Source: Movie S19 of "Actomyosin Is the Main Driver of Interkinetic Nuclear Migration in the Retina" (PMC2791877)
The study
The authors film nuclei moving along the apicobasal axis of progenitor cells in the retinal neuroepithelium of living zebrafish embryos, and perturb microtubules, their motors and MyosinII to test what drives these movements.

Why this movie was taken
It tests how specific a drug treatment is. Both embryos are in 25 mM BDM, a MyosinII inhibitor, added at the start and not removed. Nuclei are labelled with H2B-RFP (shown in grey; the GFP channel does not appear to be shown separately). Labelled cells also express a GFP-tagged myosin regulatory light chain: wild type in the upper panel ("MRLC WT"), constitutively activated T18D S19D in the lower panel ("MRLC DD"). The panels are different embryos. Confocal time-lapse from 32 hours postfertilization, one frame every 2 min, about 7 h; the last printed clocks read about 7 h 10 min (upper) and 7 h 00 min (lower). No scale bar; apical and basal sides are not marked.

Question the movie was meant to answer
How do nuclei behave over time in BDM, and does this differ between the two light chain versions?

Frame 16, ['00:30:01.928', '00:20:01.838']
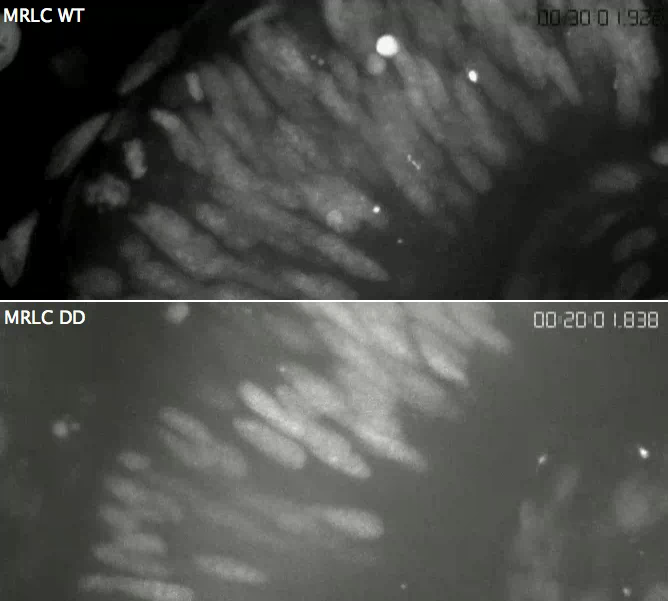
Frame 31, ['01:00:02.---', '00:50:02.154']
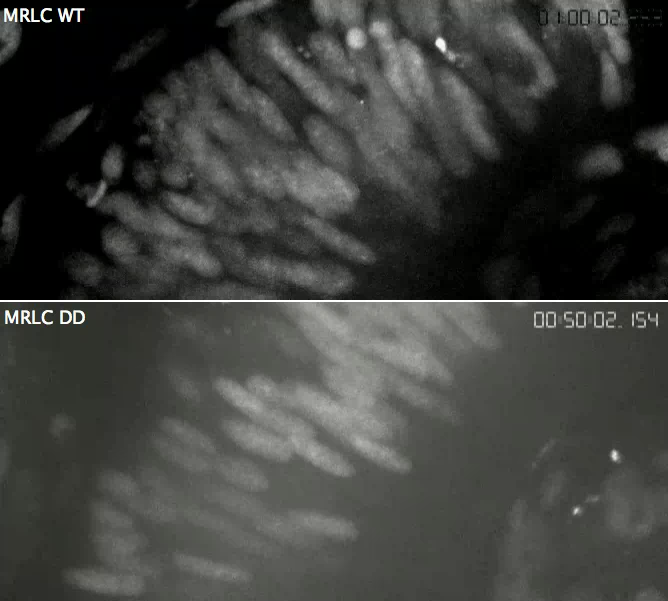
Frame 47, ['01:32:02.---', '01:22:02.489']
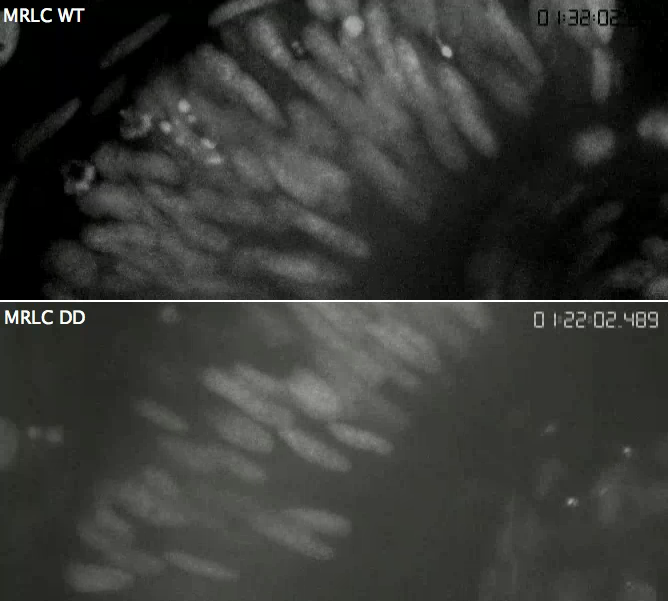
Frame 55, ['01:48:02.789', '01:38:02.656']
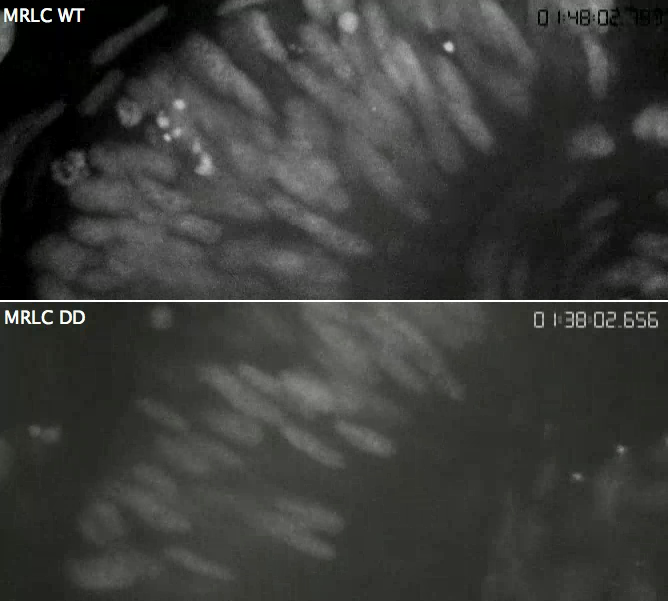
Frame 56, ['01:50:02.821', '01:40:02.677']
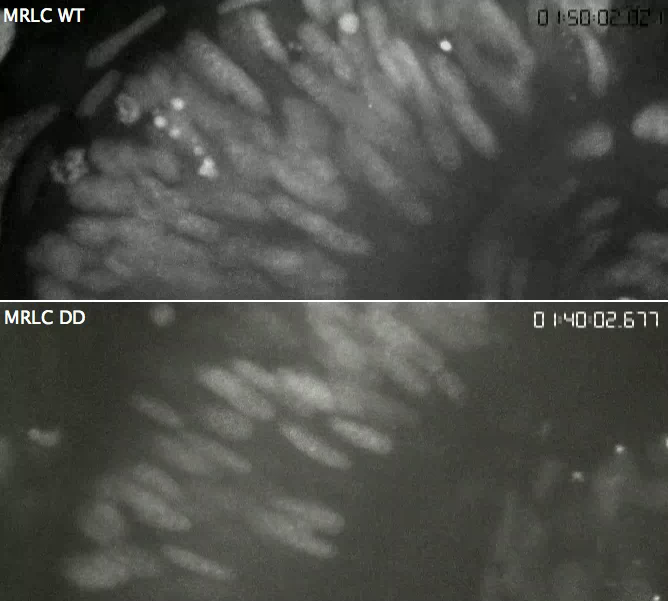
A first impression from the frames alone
Arrested progenitors hold chromosomes in a ring around an empty centre, suggesting spindle-pole failure. Seen: both progenitors keep lobed chromatin around a dark centre (clear around frames 37-56) for about 3.75 h and about 1 h. No stable plate or anaphase is visible. Inference: a persistent ring or rosette could be a monopolar spindle viewed along its axis, rather than merely a tilted plate in a poorly rounded cell. Established: in some cultured cells cortical MyosinII helps separate centrosomes after nuclear envelope breakdown, so BDM could block this step; an off-target effect of BDM is equally possible. The brief bar seen at 0:60 could be the same ring viewed edge-on.

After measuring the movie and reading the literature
Two drug-treated retinal cells stall before dividing
In one zebrafish retina treated with the myosin inhibitor BDM, two of four dividing cells followed kept condensed chromosomes, at times in a hollow ring, for about 4 hours and 1 hour and then appeared as one smooth nucleus with no division seen; the ring does not by itself show that spindle poles failed, because one cell in another movie formed a similar ring after microtubules had been destroyed.

Spindle poles were not labelled, and no depth information is available, so the proposed cause, failed pole separation, cannot be tested here.

What is seen: of four mitotic cells followed at the wild-type-light-chain margin, in one embryo, two stall and two divide or probably divide. Cell A clumps at frame 8 (0:14), passes from an arc to a ring around a dark centre, clearest at frames 28-56, then becomes a lobed mass whose hole comes and goes until about frame 120. It is one smooth nucleus from 124-126. Cell B clumps near 1:00, forms a V or triangle, then a small ring, and is smooth by about 2:10. The long condensation is confirmed; "a ring for 3.75 h" overstates it. A dark-centre index is high in both early on, but it falls near zero at many later frames in A and is no better than chance in dense tissue.

Neighbour D separated two plates by frame 12-13, and C went from rosette to bar and probably divided. In untreated movie S1 the one division followed took about 12-14 min from clumping to anaphase.

The ring does not establish a monopolar spindle. In colcemide movie S11, where the paper states that no spindle forms, one cell goes from scattered rods to a similar doughnut and open C, although its tissue layer is uncertain and it was followed for minutes, not hours. A prometaphase rosette is a typical early configuration (PMC5832872, abstract). Curved arcs and angled arms in A and B leave monopolar and multipolar spindles possible.

A general pre-anaphase block by BDM is not shown either. In the other BDM movie, S18, paired bars at 3:05 and at frames 7-8 may be separated anaphase plates, in line with the paper's account of nuclei stalled in cytokinesis. That movie shows no sustained ring.

The best reading, for these two cells only, is a prometaphase stall followed by return to one nucleus. The return without separation is inferred: area measurements are weak and a sister out of plane is possible. The nearest opened work is PMC6634967, where myosin inhibition delays congression and anaphase in human cells without obvious spindle change; PMC3814721 shows prometaphase arrest in zebrafish retinas after centrosome-gene loss, and PMC1847834 shows BDM slowing chromosomes in insect cells. MyosinII, an off-target action of BDM, light damage and ill health (a neighbour dies nearby) cannot be separated. What is left is small: two long stalls in one treated retina, not described in the passages and figure of the paper that I read.

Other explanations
Probabilities overlap; they do not sum to one.
1. Monopolar or poorly separated poles, about 15% for either cell. For: cup and V shapes in A 30-36 and B 37-42; long arrest. Against: a ring arises without microtubules in 1 of 1 S11 cell; 0 of 1 other BDM movies shows a sustained ring; paranitroblebbistatin cells showed no obvious spindle-shape difference. Deciding test (poles labelled, 3D) cannot be run on these data.
2. Bipolar plate or prometaphase toroid seen face-on and rotating, about 25%. For: C alternates rosette and bar; A's ring and C's plate are similar in size. Against: A's hole is larger than C's by eye and index, and A shows no stable bar.
3. Multipolar figure, about 10%: two holes in A at 37-41, angled arms in B. Untested.
4. Apoptotic ring condensation, about 5% for A and B: a neighbour shows shells at 42-44, then bright balls, but A and B decondense. The dying neighbour also makes general ill health or light damage a live cause of the stall.
5. Display or focus artefact, under 5%: the ring persists over many frames across brightness jumps. Focus can still account for its intermittency.

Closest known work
Nearest opened: PMC6634967 (passages): human cells; paranitroblebbistatin delays congression and anaphase, without an obvious spindle-shape difference. Left as new: only that 2 cells in a living retina in BDM stall for about 1 and 4 h and appear to exit as one nucleus.
PMC3814721 (passages opened): zebrafish retina; centrosome-gene loss gives prometaphase-like arrest through 2-3 h movies, cells with one or no centrosome. Same tissue and H2B look; different cause, poles labelled.
PMC1847834 (passages opened): BDM slows or stops anaphase chromosome movement in crane-fly spermatocytes. Same drug; different stage and cell.
PMC4696517 (passages opened): actomyosin needed for rounding force under confinement; background.
PMC5832872 (abstract only): prometaphase rosette is a typical early configuration.
PMC4490568 (abstract only): Eg5-driven centrosome separation countered by Tiam1-Rac. Rosenblatt 2004, on cortical MyosinII and centrosome separation, is recalled from memory and was not found or opened.

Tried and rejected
Ring index as a stand-alone detector: rejected, dense tissue scores as high. Integrated H2B to test 4N: not used, because of display and focus jumps. Area before/after: weak; thresholds leak into neighbours (B frame 80, C frame 37). Automated ring diameter: masks touch the crop. First enlarged strip of cell A (second panel of) was badly centred; superseded by a check. S17 as the specific-inhibitor test: 30-min sampling, no clear mitotic figure, uninformative. Reading S18's bars as arrested single plates: not kept, because paired bars may be anaphase and cell identity across 30 min is unknown. No check remains possible for poles or the third dimension, since the movie has one displayed plane or projection and one marker.

